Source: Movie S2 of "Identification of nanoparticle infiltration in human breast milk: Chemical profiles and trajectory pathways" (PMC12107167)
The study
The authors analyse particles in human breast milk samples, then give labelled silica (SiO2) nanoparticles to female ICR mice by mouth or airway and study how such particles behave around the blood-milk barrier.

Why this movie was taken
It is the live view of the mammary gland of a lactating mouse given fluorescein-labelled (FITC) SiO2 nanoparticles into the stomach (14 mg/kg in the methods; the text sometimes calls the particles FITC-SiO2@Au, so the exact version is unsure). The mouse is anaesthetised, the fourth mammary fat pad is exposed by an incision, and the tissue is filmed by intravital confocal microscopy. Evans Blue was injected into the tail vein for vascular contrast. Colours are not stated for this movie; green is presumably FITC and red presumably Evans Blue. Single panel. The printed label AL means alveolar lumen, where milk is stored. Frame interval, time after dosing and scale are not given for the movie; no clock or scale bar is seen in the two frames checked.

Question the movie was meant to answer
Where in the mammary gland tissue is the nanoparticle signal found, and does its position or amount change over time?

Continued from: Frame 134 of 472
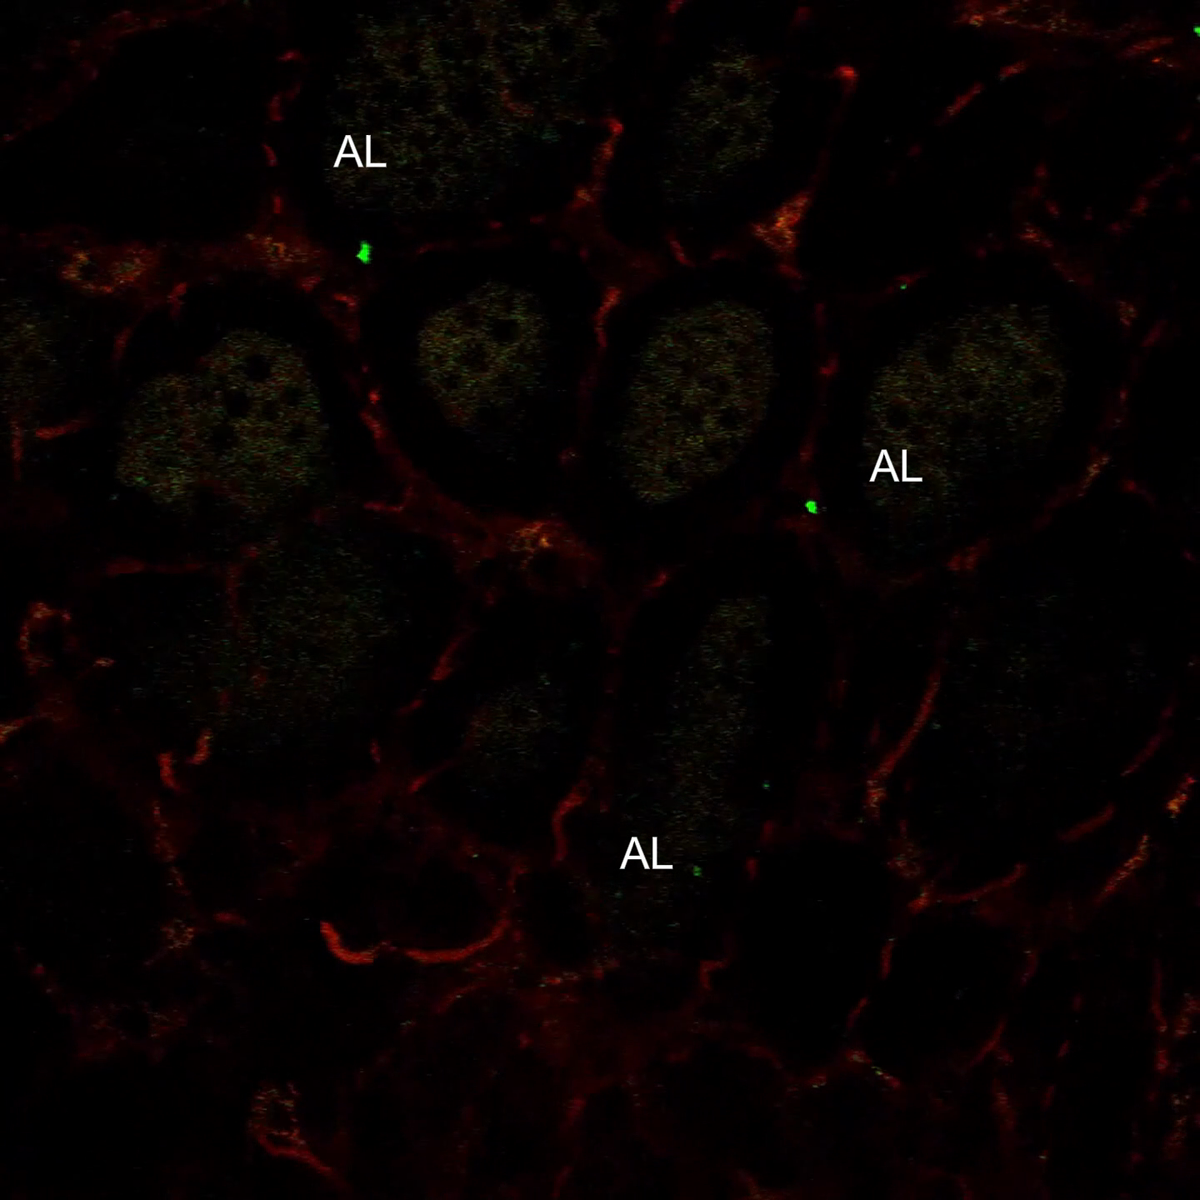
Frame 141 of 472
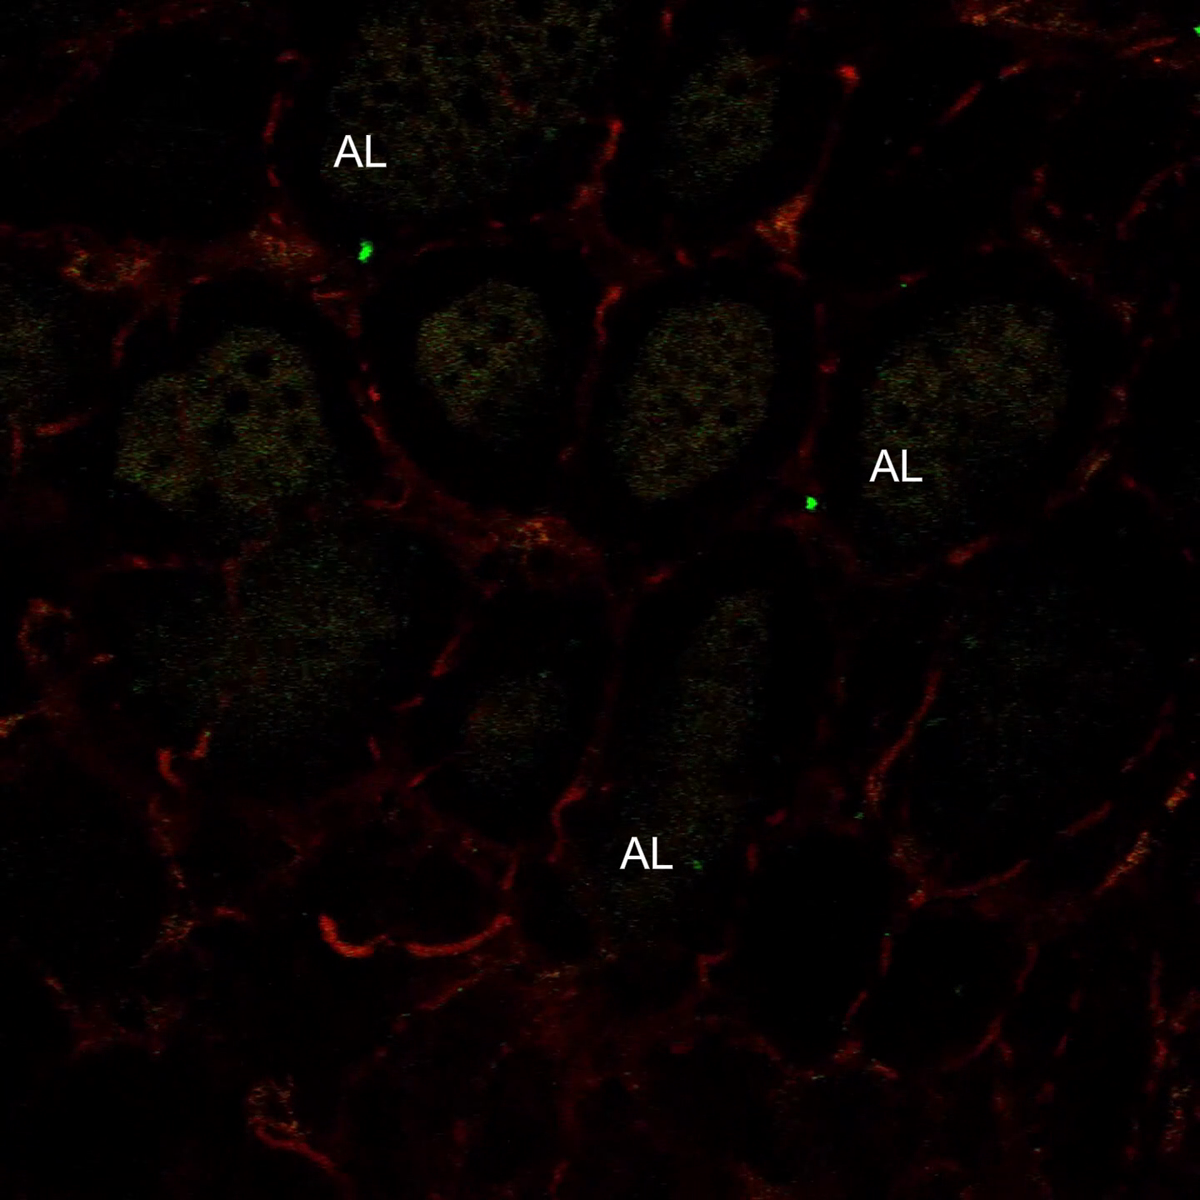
The gland goes on holding its larger particle deposits at the alveolar margins, while the travelling speck drops out of view. Both large FITC clusters keep their places beside the same septa. The weaker speck at the lowest labelled lumen shifts slightly along with the adjacent capillary, as expected of material fixed in tissue rather than floating in milk, though stagnant milk would also move with its alveolus. The speck that had crossed to the far rim of this alveolus is gone; whether it went on into the opposite septal capillary is not seen. Another faint speck, farther out near that capillary, is probably a fixed deposit, because one lay in the same place on earlier swings to this depth.

Blood is probably still flowing. The capillary left of the uppermost labelled alveolus again rearranges its Evans Blue-filled stretches and gaps while nearby clusters and lumens barely move, favouring passing blood cells somewhat over a depth change. By contrast, the curved vessel left of the lowest labelled alveolus keeps its narrow gap, suggesting a constriction, a bend out of the section or a stalled cell.

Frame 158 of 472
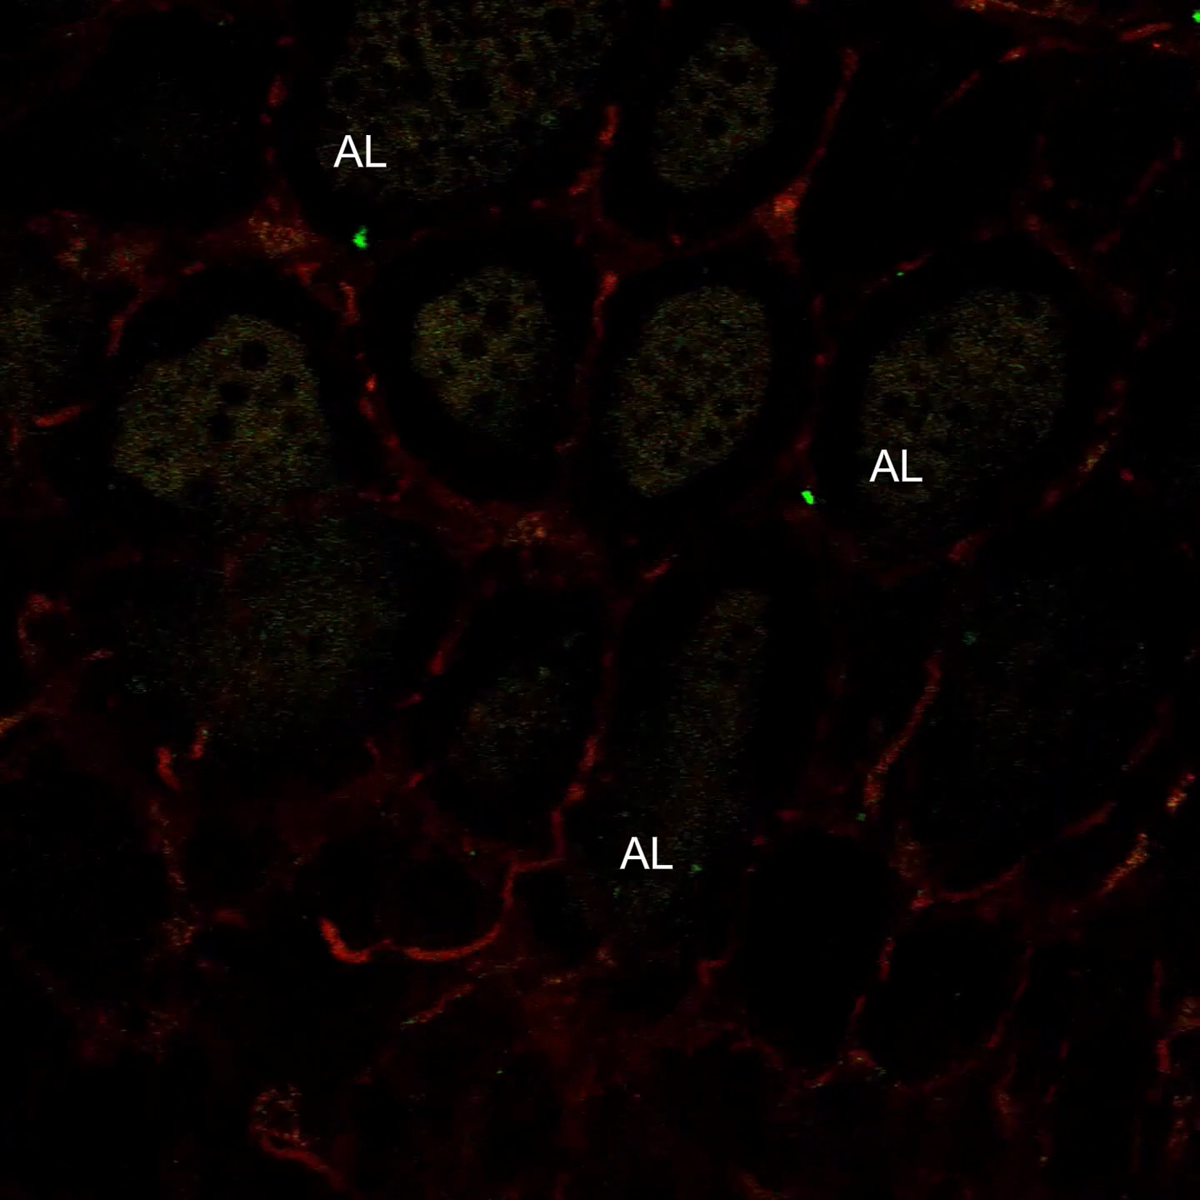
The gland's capillary bed now shows a more continuous plasma path. The vessel left of the lowest labelled alveolus joins its curved stretch to the septal capillary above as Evans Blue-filled segments appear and then link. Plasma flowing in behind departing blood cells would do this. However, the final join coincides with milk dimming and the large FITC clusters brightening, so tissue motion probably contributes by bringing the bend into the section. The curve itself keeps its thin, faint neck, which favours a fixed narrowing or a bend partly outside the section.

Both large clusters stay beside the same septa, and the speck at the lowest labelled lumen persists though it dims at the far depth. The speck farther out, near the septal capillary to the right of that lumen, brightens again as the tissue swings to the depth where it was seen before, so retention fits well. A faint patch at the edge of the uppermost labelled lumen, weakly present since the start, is too dim to show entry into milk.

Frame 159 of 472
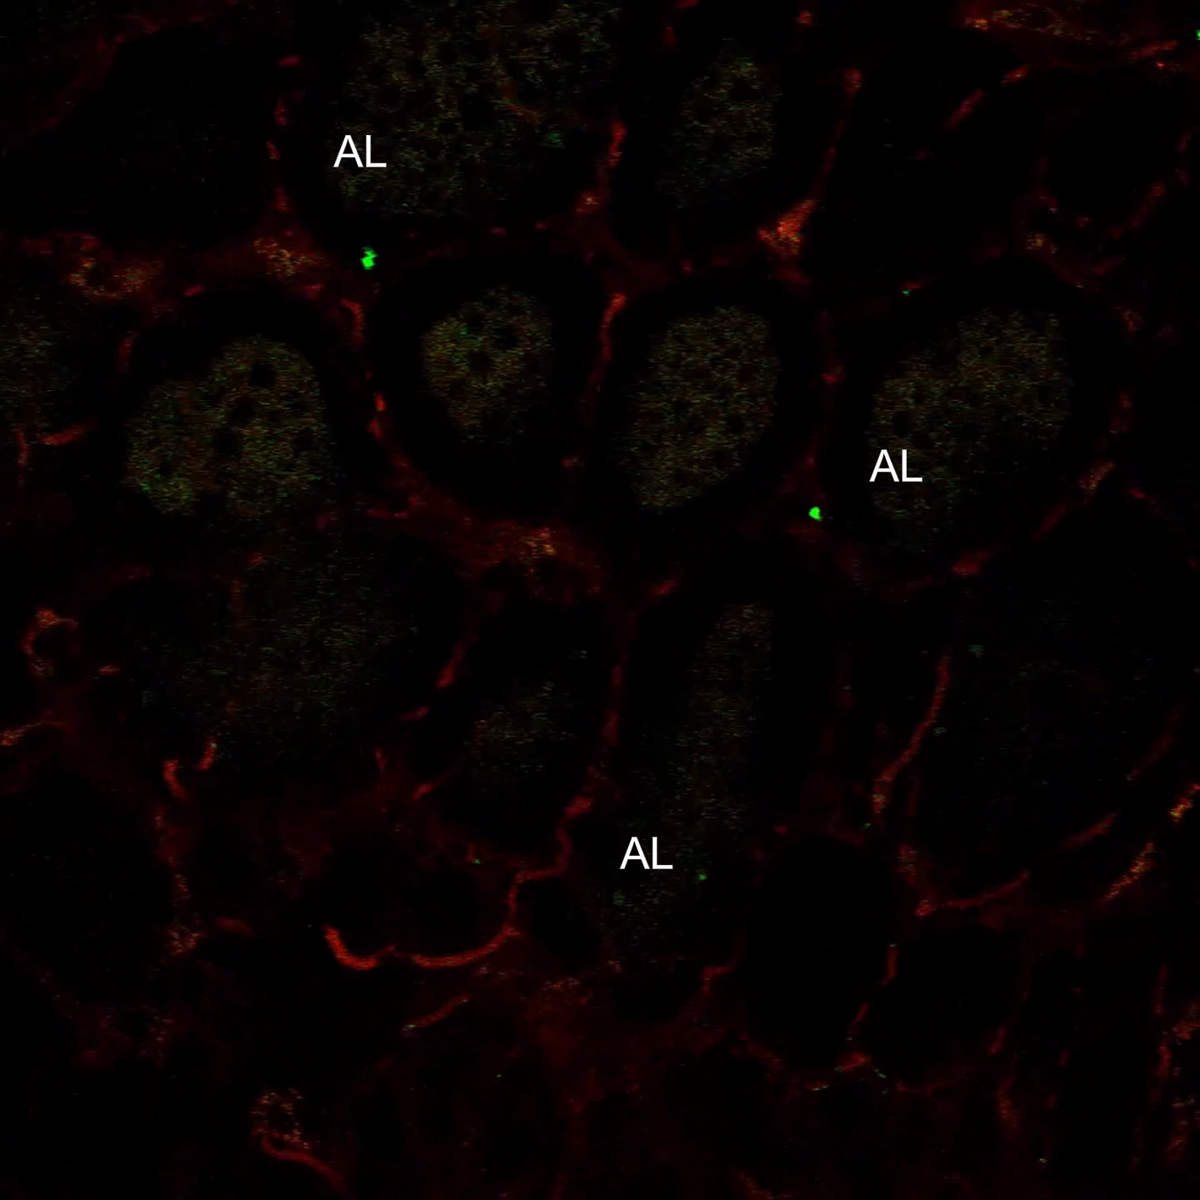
The gland is being moved as a whole, probably by a breath, and keeps its particles in place. The two large FITC clusters, the speck at the lowest labelled lumen and those in the septa all shift in the same direction as the capillaries and lumens beside them, which again fits retention.

The upper alveoli move about four times as far as the lowest tissue, so the rows appear to crowd together. This is unlikely to be myoepithelial contraction, because individual lumens keep their size and the main fat-globule voids their arrangement. Uneven stretching, or movement during the line-by-line scan, explains it better. Some lumens dim slightly, as with a depth change, and the curved capillary keeps its link to the septal capillary above.

The faint FITC patch in the uppermost lumen persists and travels with its alveolus. It could be material in milk, or in epithelium just above or below; its route there was not seen.

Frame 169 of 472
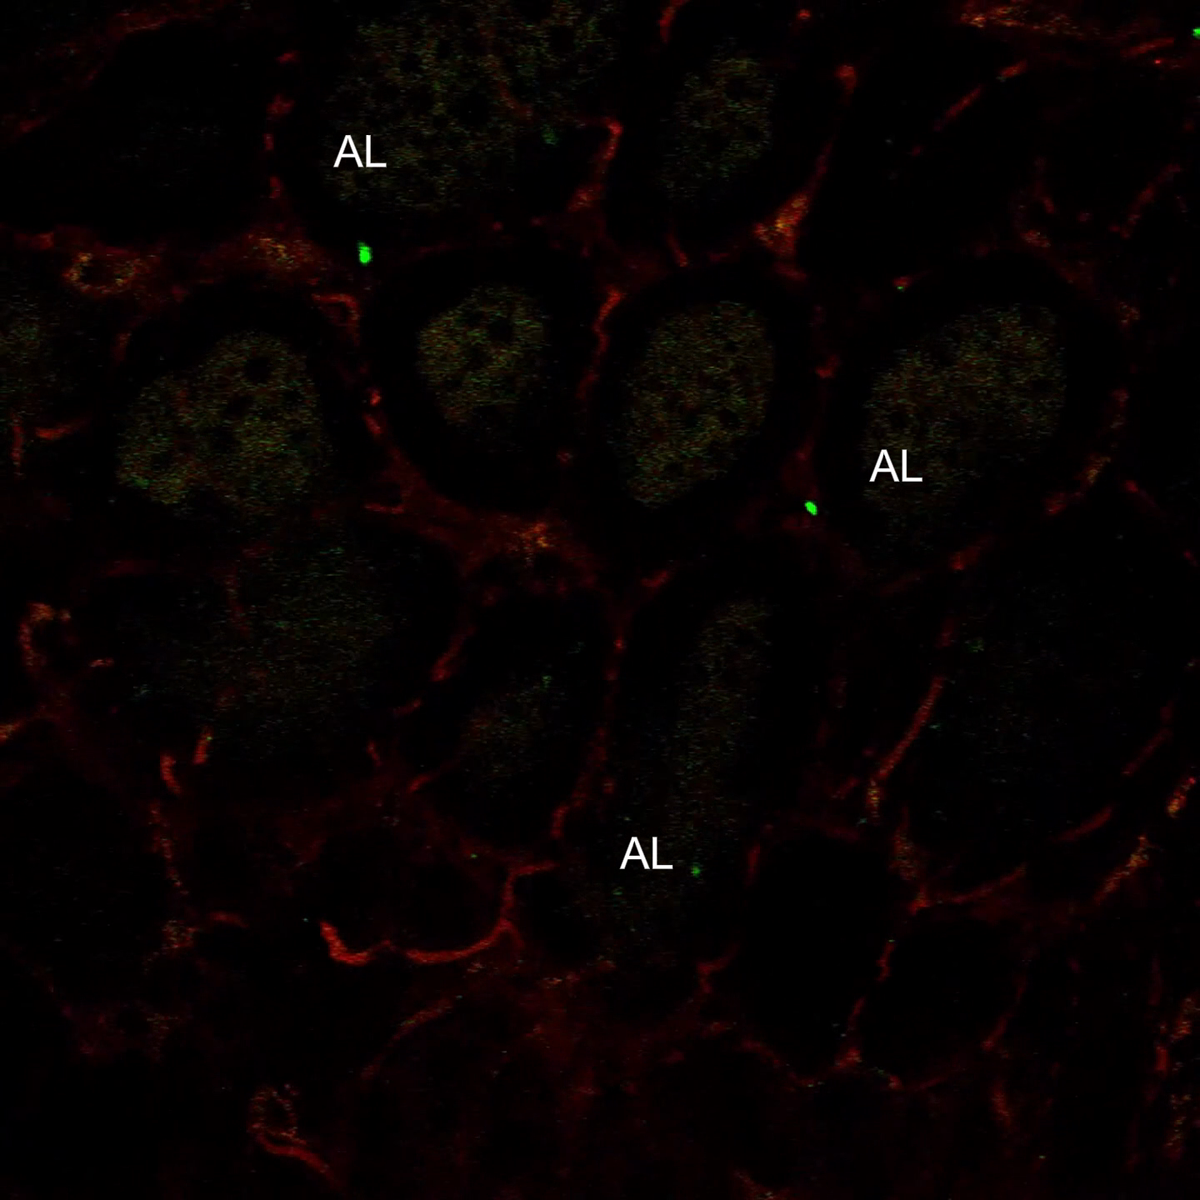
The gland still holds its particles, with no sustained crossing into milk. A breath-like shift moves the tissue and then partly reverses. Both large FITC clusters, the speck at the lowest labelled lumen and the patch in the uppermost one keep their places beside the same structures, again fitting retention. A bright FITC spot at the extreme upper right becomes clearer as this shift carries it into view, so it is not evidence of a new delivery.

The capillaries rearrange more than their surroundings. Below the upper cluster, a short Evans Blue-filled stretch lengthens into a hook, while the link between the curved vessel and the septal capillary above it opens again. Passing blood cells would explain both, although depth change could contribute.

A faint FITC speck shows again at the edge of the small, dim lumen left of the lowest labelled alveolus, where one was seen near the start and on an earlier swing. It may lie in epithelium or milk; no route into it is seen.

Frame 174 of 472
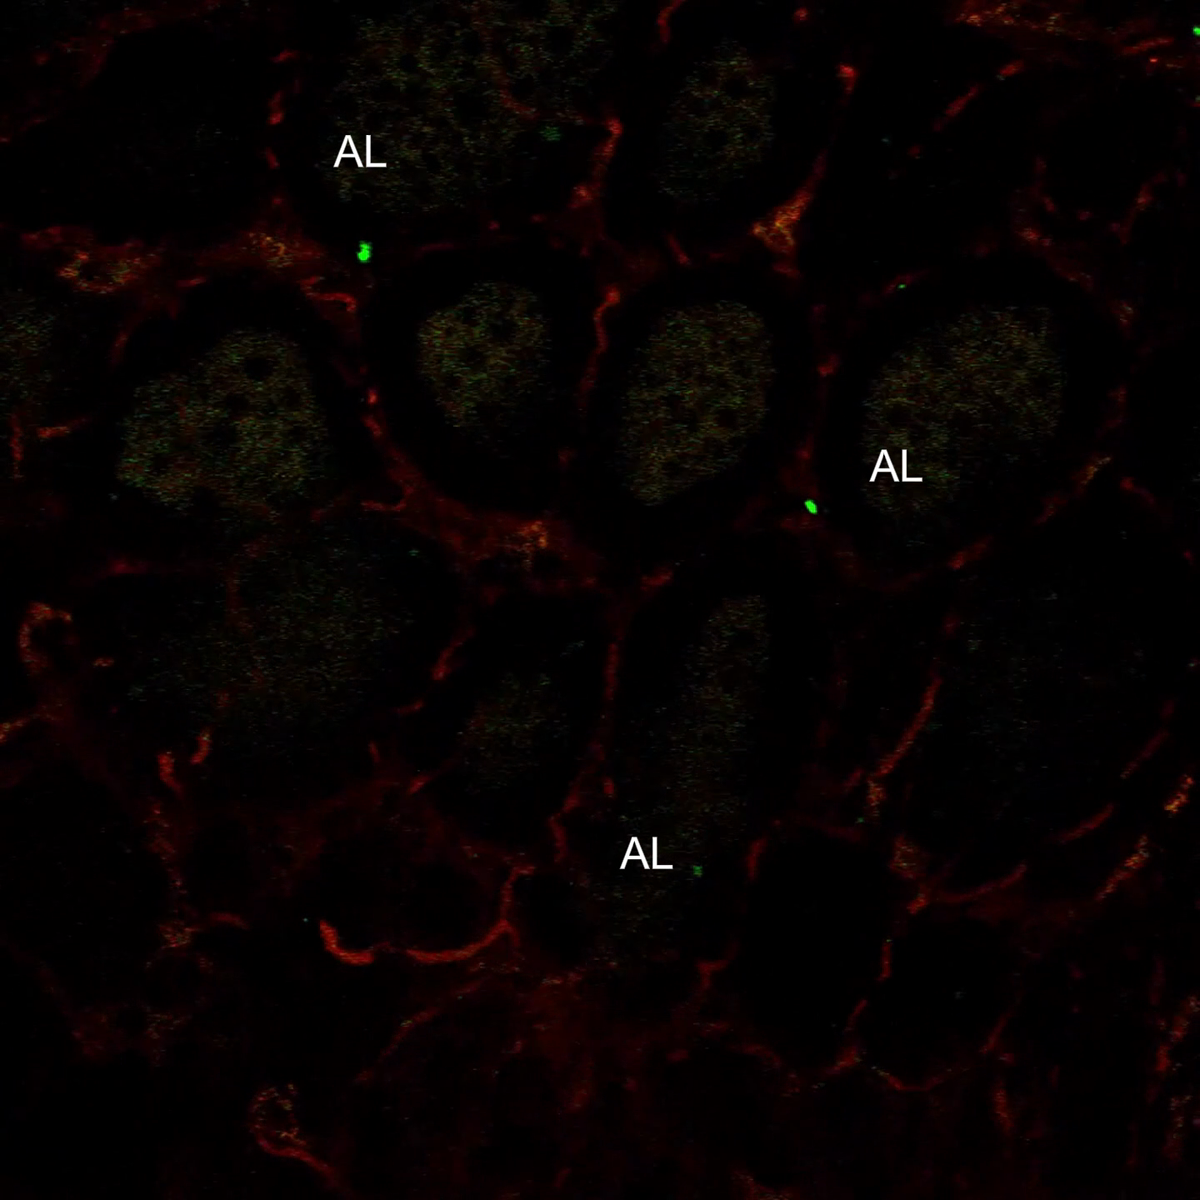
The gland is almost still in this interval, and its larger particle deposits stay in place while the faintest FITC specks change. Both large clusters remain beside the same septa, and the patch in the uppermost lumen and the speck at the lowest one persist. The tissue hardly shifts and milk brightness does not change, so the section has stayed at nearly the same depth.

In the single step to this image, the speck at the small dim lumen left of the lowest labelled alveolus is lost, and another shows at the edge of the larger dim lumen to the left. With no depth change to explain this, the weak specks may be close to the detection limit, or may be moving locally. They are too faint to be followed from one alveolus to the other and do not demonstrate retention in milk.

Blood probably still flows. The hook below the upper cluster alters its Evans Blue-filled outline without a matching tissue shift, as passing blood cells could cause, while the curved capillary keeps its thin neck and its link upward. No sustained milk entry is seen.

